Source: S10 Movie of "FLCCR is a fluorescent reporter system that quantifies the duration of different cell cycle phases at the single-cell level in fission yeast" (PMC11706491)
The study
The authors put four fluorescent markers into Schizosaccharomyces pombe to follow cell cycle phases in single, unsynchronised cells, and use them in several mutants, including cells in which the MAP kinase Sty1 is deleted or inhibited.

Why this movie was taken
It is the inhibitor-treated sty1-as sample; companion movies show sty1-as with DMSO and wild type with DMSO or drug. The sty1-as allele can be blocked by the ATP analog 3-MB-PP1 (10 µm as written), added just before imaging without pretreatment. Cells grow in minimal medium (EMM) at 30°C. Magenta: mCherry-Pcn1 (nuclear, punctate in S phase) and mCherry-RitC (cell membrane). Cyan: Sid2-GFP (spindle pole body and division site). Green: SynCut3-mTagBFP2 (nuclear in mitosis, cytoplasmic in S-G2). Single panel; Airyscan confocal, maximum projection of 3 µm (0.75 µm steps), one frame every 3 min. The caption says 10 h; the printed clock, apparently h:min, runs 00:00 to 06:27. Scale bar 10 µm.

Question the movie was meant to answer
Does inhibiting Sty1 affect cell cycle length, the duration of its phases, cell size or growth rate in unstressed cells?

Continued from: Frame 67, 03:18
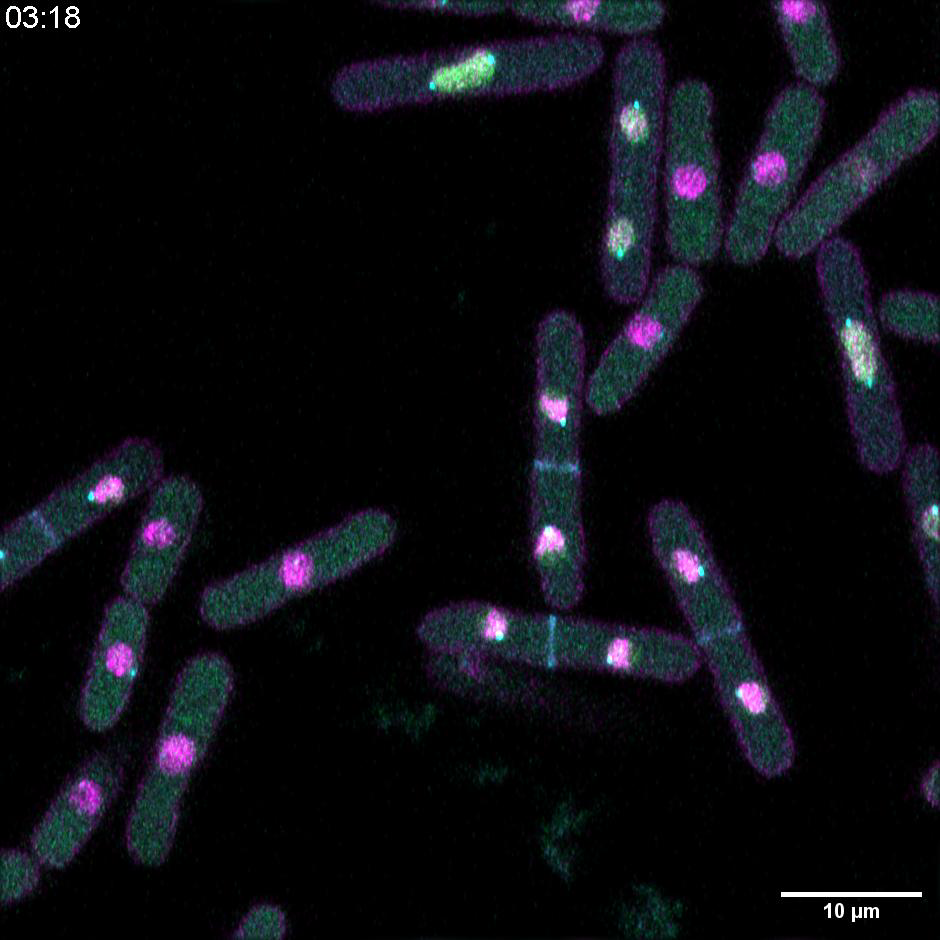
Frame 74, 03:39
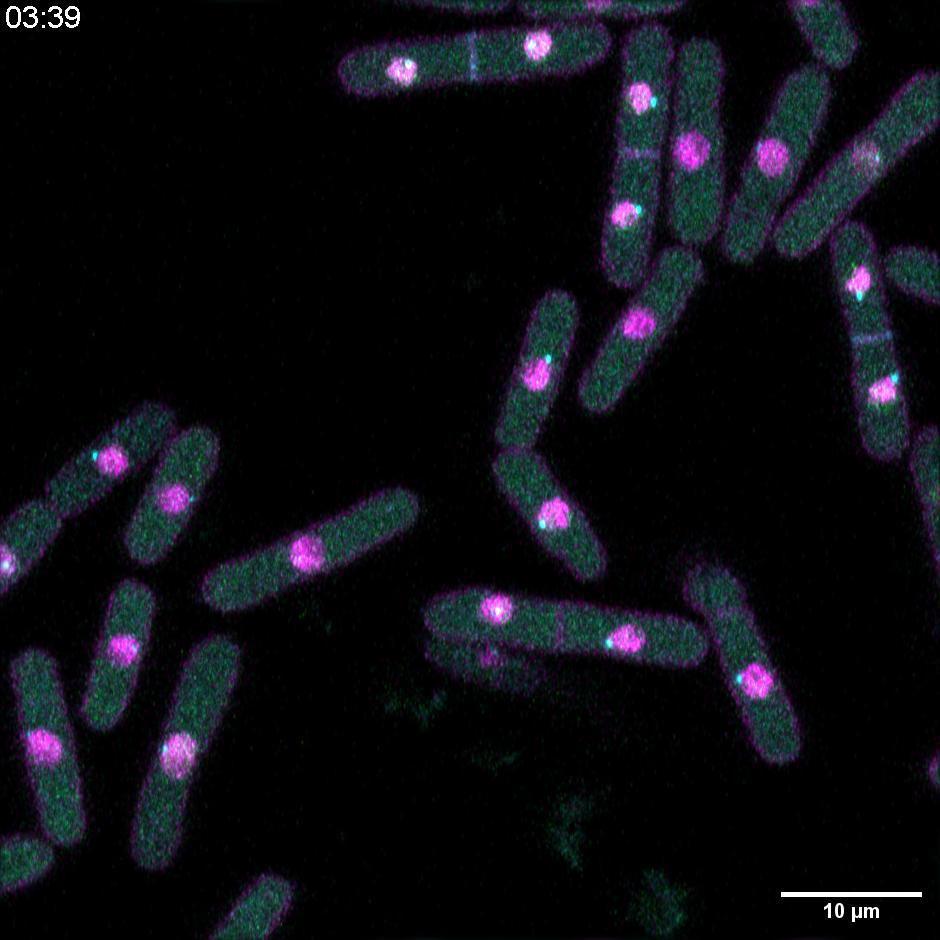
Six mitotic cells, all but one of them about 18 µm or longer, are now turning into daughters, and septation keeps its usual pace in the inhibitor. Sid2 leaves the central, tilted and horizontal septa between about 03:24 and 03:30, leaving RitC partitions and Pcn1-rich nuclei. The central daughters hinge apart at 03:36, again about 12 minutes after Sid2 leaves, and are born about 11 µm long, so delayed entry passes extra length to the next generation. The tilted pair has probably also split, as one half drops out of the imaged depth, while the horizontal pair stays joined.

The upper upright, right-hand and top cells lose nuclear SynCut3 and recruit Sid2. The top and right-hand cells divided their nuclei by 03:21 and have Sid2 across the middle by 03:30, despite differing in length, so late mitosis does not scale obviously with size.

Several interphase cells gained about 1.5 µm. In the lower-left cell, about 17 µm long, SynCut3 brightens the nucleus from about 03:36, suggesting Cdk1 activation.

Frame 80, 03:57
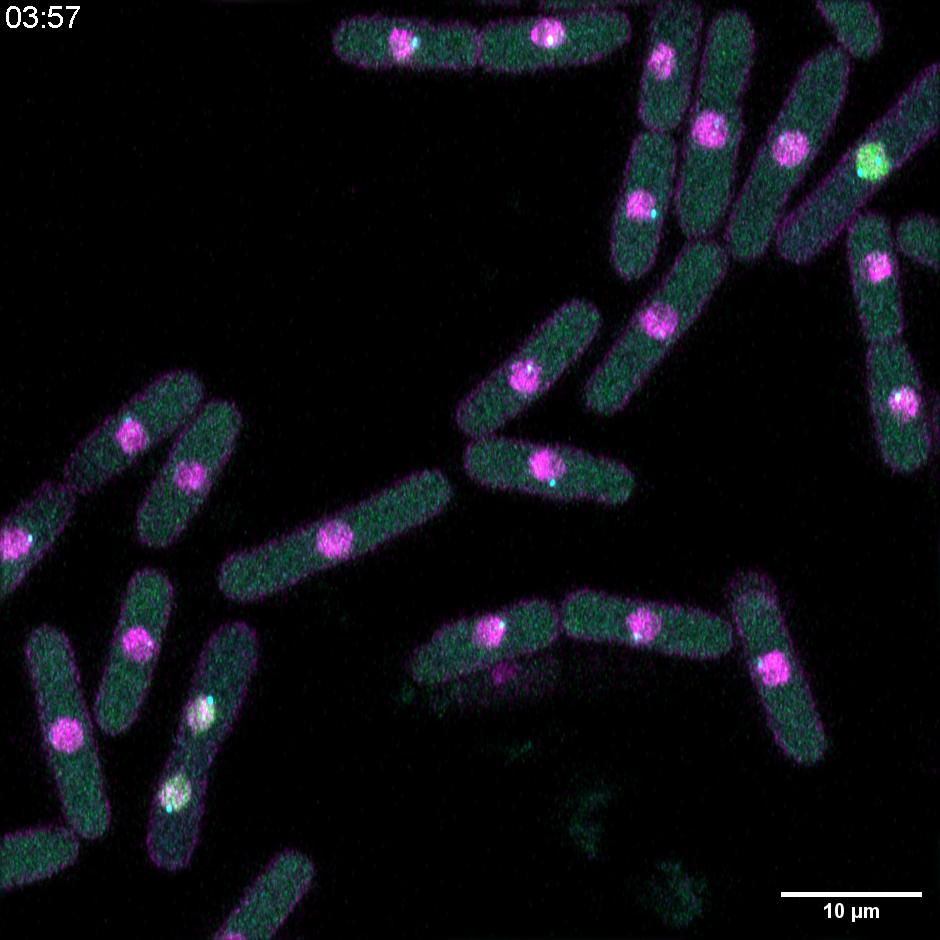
The lower-left cell commits to mitosis and segregates its chromosomes, while the preceding group of divisions ends in separation, so both steps keep their earlier pace after almost four hours of inhibitor. SynCut3 filled its nucleus and left the cytoplasm by 03:45–03:48. The nucleus stretched through 03:54 and had divided by 03:57, with Sid2 on the outward-facing poles, at a length of about 18 µm. The upper-right diagonal cell, at least 17–18 µm long, imported SynCut3 mainly from 03:54. Its two Sid2 foci at the nucleus suggest that the spindle poles have separated.

The horizontal pair hinged apart around 03:42–03:45, the upper upright pair by 03:54, and the top and right-hand pairs by 03:57. Their daughters differ, at roughly 9–12 µm, because their mothers did. The horizontal daughters' Pcn1 was mottled around separation and more even by 03:54, possibly S phase ending.

Longer G2 cells gained about 1–1.5 µm, again showing sustained growth before entry rather than slow mitosis. Only the controls can show whether Sty1 inhibition lengthens that G2.

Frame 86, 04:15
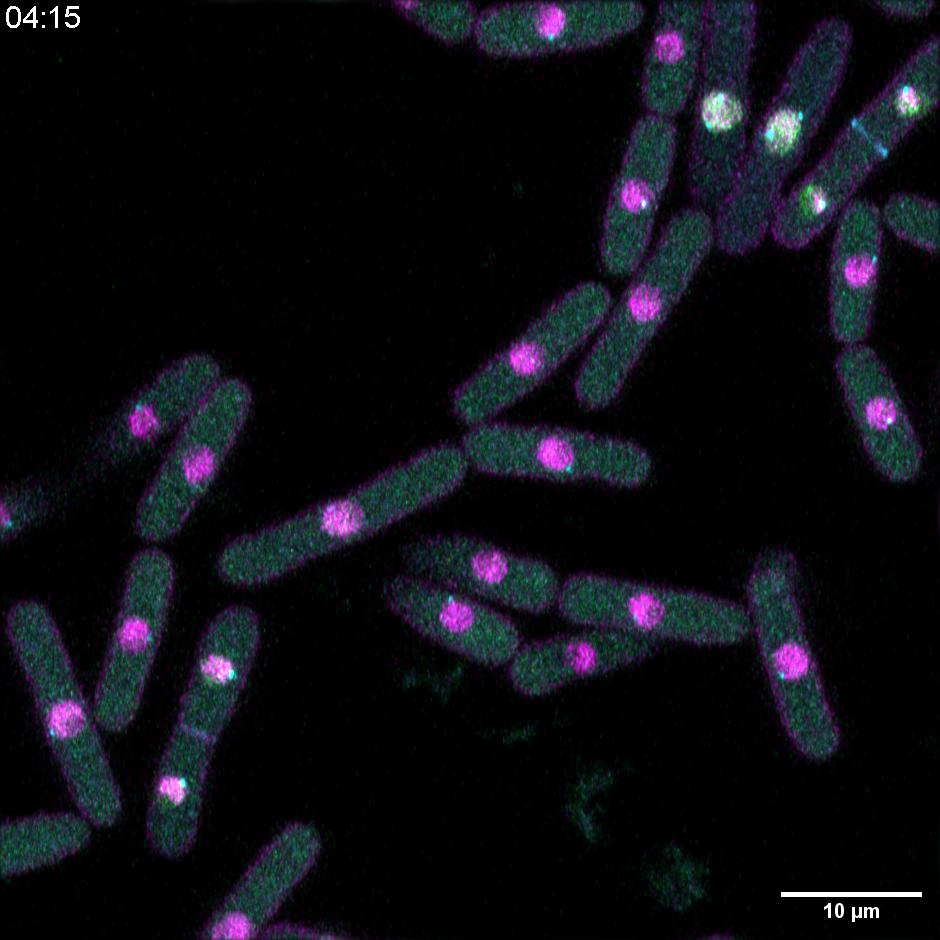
Cdk1 switches on in another two G2 cells while two earlier mitoses run through to septation, so the pattern of long G2 growth and quick division persists past four hours in the inhibitor. In the neighbouring pair near the upper-right diagonal cell, SynCut3 built up in the nuclei from about 04:06 and the cytoplasm was depleted by 04:12–04:15. The slanted one has Sid2 on opposite sides of its nucleus, so its poles have separated, at about 18 µm after gaining more than 1 µm.

The diagonal cell stretched its nucleus at 04:03, divided it by 04:06 and had Sid2 at mid-cell by 04:12. SynCut3 is now leaving its nuclei. In the lower-left cell, Sid2 arrived around 04:03 and is fading at 04:15 as Pcn1 dominates the nuclei.

The two extra cells beside the horizontal daughters did not divide from them in this interval; they rose into the imaged depth around 04:06–04:12. They are probably the daughters of the half-hidden cell that lay beneath this pair and was already septated at 03:03. Recent daughters gained roughly 1 µm, so growth resumes soon after separation.

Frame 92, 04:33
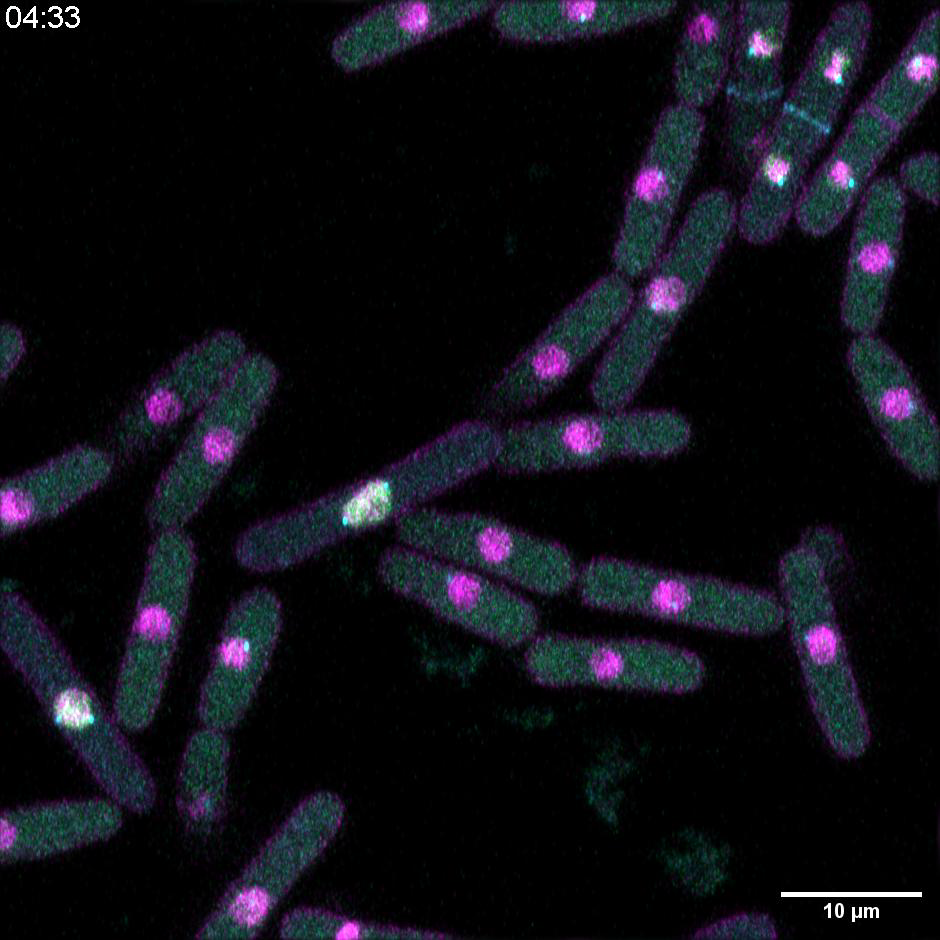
Three more G2 cells switch on Cdk1 at roughly 17–20 µm, still a broad range after four and a half hours in the inhibitor. In the long central cell, about 20 µm after gaining roughly 1 µm, SynCut3 filled the nucleus from 04:24 and left the cytoplasm by 04:30. By 04:33 its nucleus stretches between separated Sid2 poles. The left-edge cell, at least 18 µm long, follows slightly behind, while the slanted upper cell, about 17–18 µm, is only beginning to import SynCut3.

The upper neighbours both divided their nuclei by 04:24, then recruited Sid2 to mid-cell at about 04:27 and 04:30. In the diagonal cell, Sid2 left around 04:27, leaving a RitC partition between Pcn1-rich nuclei. The lower-left pair hinged apart by 04:30; its lower daughter looks short because it tilts out of depth.

Mitotic progression again takes minutes while interphase cells keep lengthening, so any Sty1 effect on size still points to G2 rather than M phase, pending controls.

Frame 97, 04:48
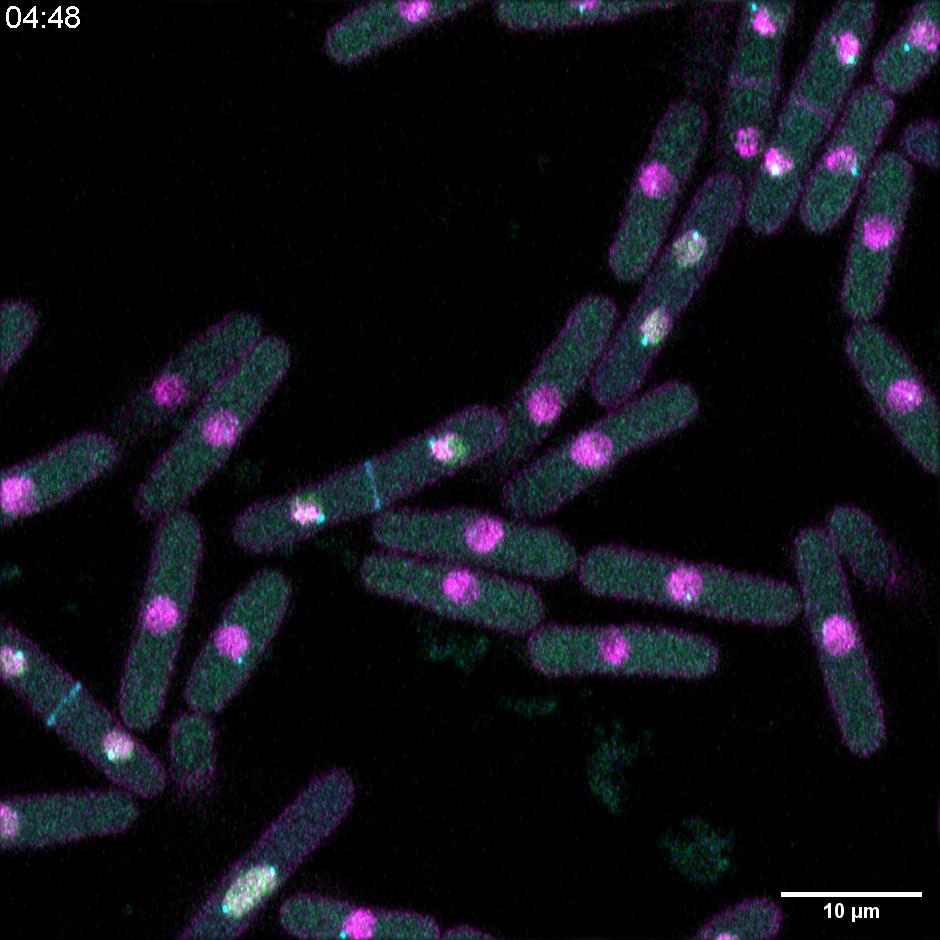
Chromosome segregation, mitotic exit and septation proceed rapidly in the inhibitor, and another G2 cell has switched on Cdk1. The central cell divided its nucleus by 04:36 and the left-edge cell by 04:42, yet both recruited Sid2 to the cell edges at 04:45 and across the middle by 04:48. As in earlier cells, the anaphase-to-septation interval varies by several minutes. SynCut3 is returning to both cytoplasms.

The slanted cell, about 18 µm long, emptied its cytoplasm of SynCut3 by 04:39 and divided its nucleus by 04:48. The bottom cell, at least 16 µm long, imported SynCut3 mainly from 04:36–04:42 and now stretches its nucleus between two Sid2 poles.

Sid2 left the upper neighbours' septa by about 04:48, exposing RitC partitions. The diagonal pair hinged apart by 04:42, about 15 minutes after Sid2 left; its fully visible daughter is about 12 µm long.

Several interphase cells gained roughly 1 µm, so growth continues outside M phase.

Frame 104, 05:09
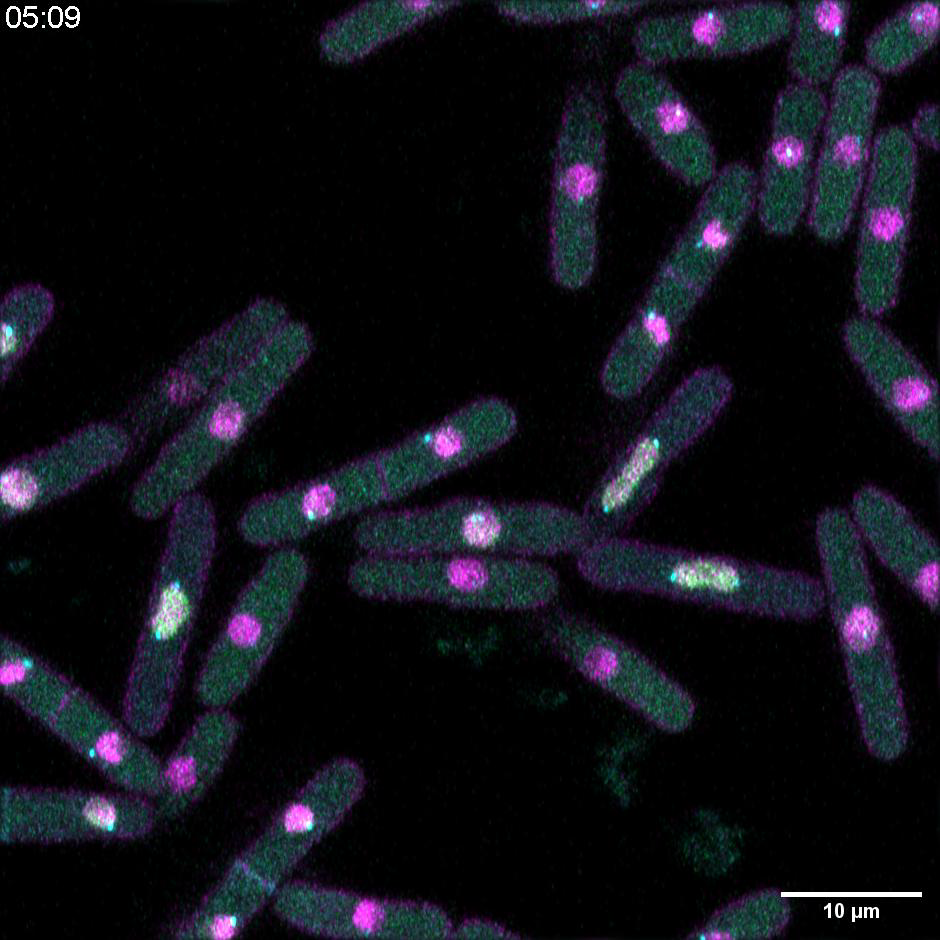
Three more G2 cells switch on Cdk1 within minutes of one another, but at only about 16–19 µm, so entry size has not climbed steadily from the 20–21 µm seen earlier. In the left upright, right-hand horizontal and tilted central cells, SynCut3 entered the nuclei by about 05:00 and left the cytoplasm by 05:03–05:06. Separated Sid2 poles now flank stretching nuclei, the left one lagging. All three are daughters followed from birth: the two born at roughly 11–12 µm around 03:36–03:45 took about 75–85 minutes to re-enter mitosis, whereas the left upright one, born at about 9–10 µm around 03:10, took about 110. The upper horizontal cell may be next, as its nucleus turns paler.

In the slanted upper cell the nuclei moved apart until 04:54. SynCut3 then drained out, the poles swung inward by 05:00, and a faint partition now crosses mid-cell. The bottom cell divided its nucleus by 04:51 and has had Sid2 at its septum since about 05:03. Sid2 left the central septum by 05:00 and the left-edge septum soon after, as Pcn1 came to dominate their nuclei.

The upper neighbours separated around 05:00, completing cell division at the usual pace in the inhibitor.

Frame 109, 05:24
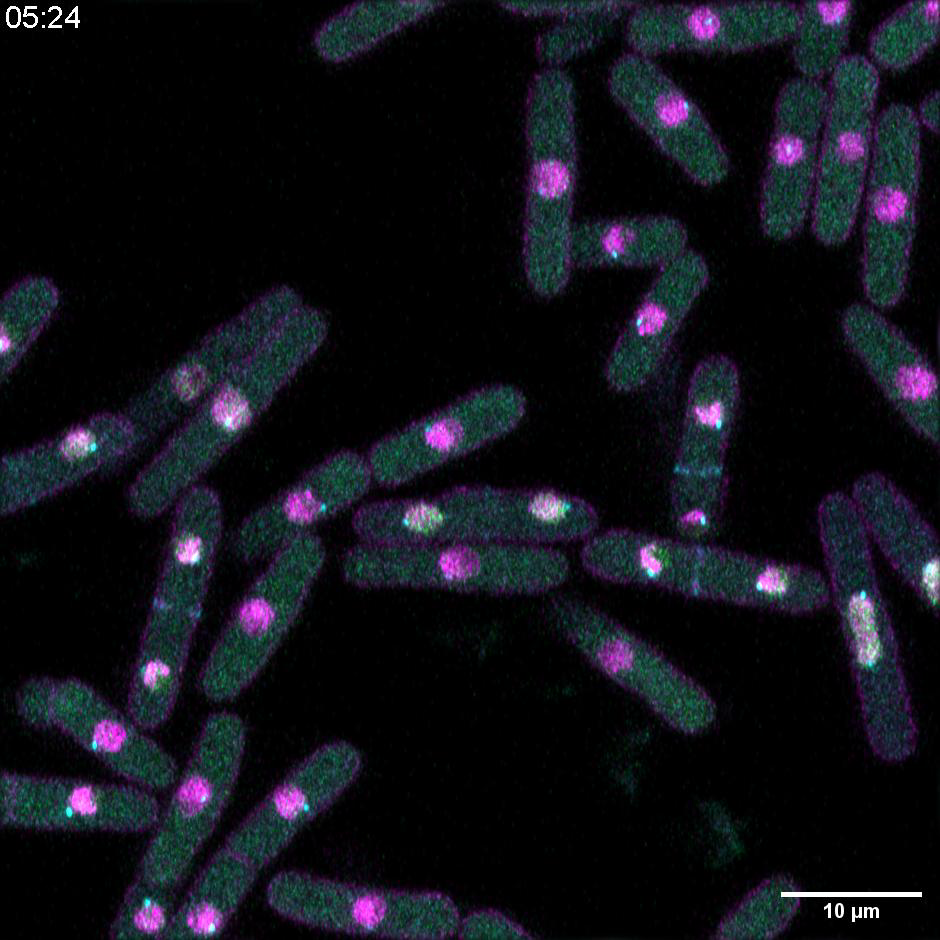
Mitotic exit now triggers septation in the three cells that had just entered, while further G2 cells switch on Cdk1 after more than five hours in the inhibitor. The tilted and right-hand cells divided their nuclei by 05:12, the left upright one by 05:15. Sid2 crossed the tilted cell by 05:18, and reached the other two division sites by about 05:18–05:21. SynCut3 is draining from their nuclei, as expected when Cdk1 activity falls.

The upper horizontal cell, about 17 µm long, did enter mitosis: SynCut3 filled its nucleus by 05:12, and the nucleus stretched by 05:18 and divided by 05:21. The right-hand upright cell, about 19 µm, follows, its nucleus elongating between separated Sid2 poles. A diagonal cell of similar length is importing SynCut3.

The central, slanted and left-edge pairs hinged apart around 05:15–05:18; the central one did so about 15 minutes after losing septal Sid2. Entry size stays broad while M phase stays brisk, so inhibition imposes no obvious mitotic block; whether G2 is lengthened still needs the controls.

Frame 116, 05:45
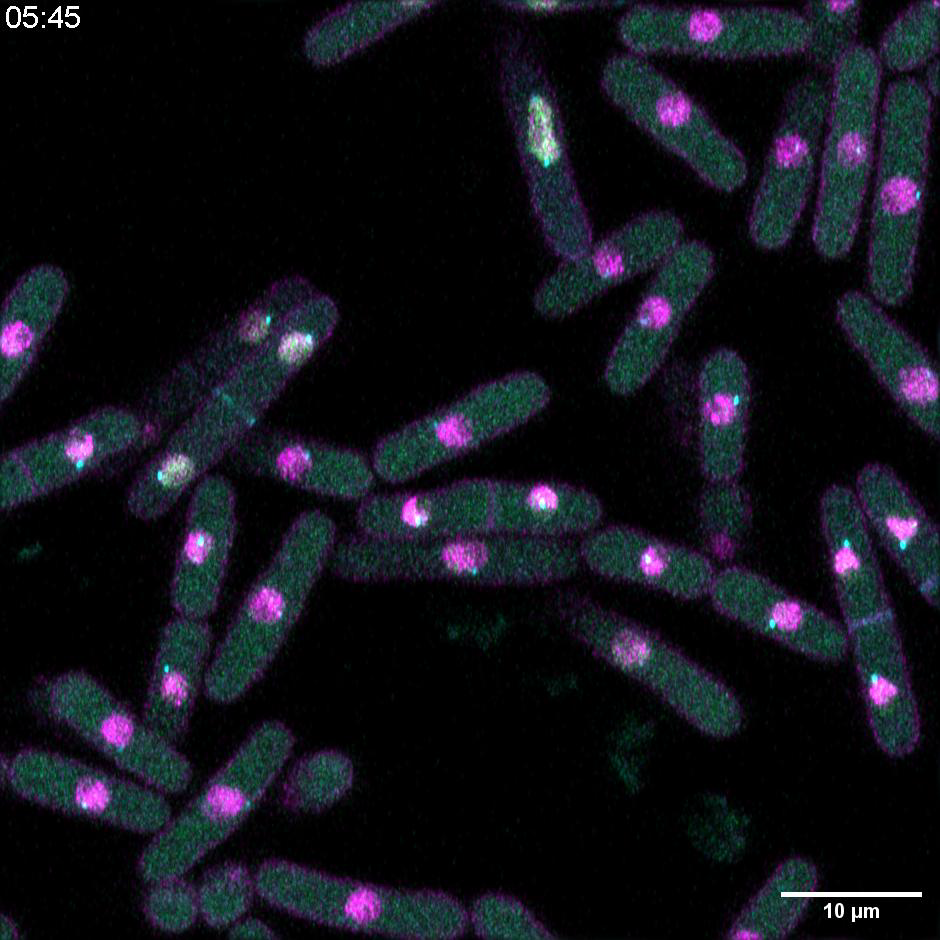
Long G2 cells keep feeding a fast M phase in the inhibitor, and the cells committed earlier now finish dividing. In the diagonal cell, about 20 µm long, SynCut3 left the cytoplasm by 05:30, the nucleus stretched by 05:36 and divided by 05:39, and Sid2 has reached mid-cell by 05:45. Its partly out-of-depth neighbour also shows two nuclei by 05:39. The right-hand upright cell divided its nucleus by 05:27 and recruited Sid2 by 05:33.

The tilted, right-hand and left upright pairs hinged apart by about 05:36–05:42. The left upright pair did so some 12–15 minutes after Sid2 left its septum, but the right-hand pair took only 6–9 minutes, so the step from septum completion to separation is not a fixed interval. The upper horizontal pair remains joined by RitC membrane between Pcn1-rich nuclei.

Upstream, the upper upright cell, only about 16–17 µm, took up SynCut3 by 05:36 and now stretches its nucleus. A lower diagonal cell is probably starting. Some interphase cells gained about 1.5 µm, whereas several bottom daughters look shorter because they tipped upright. Entry size thus still varies more than mitotic timing, and the controls must decide whether Sty1 matters.

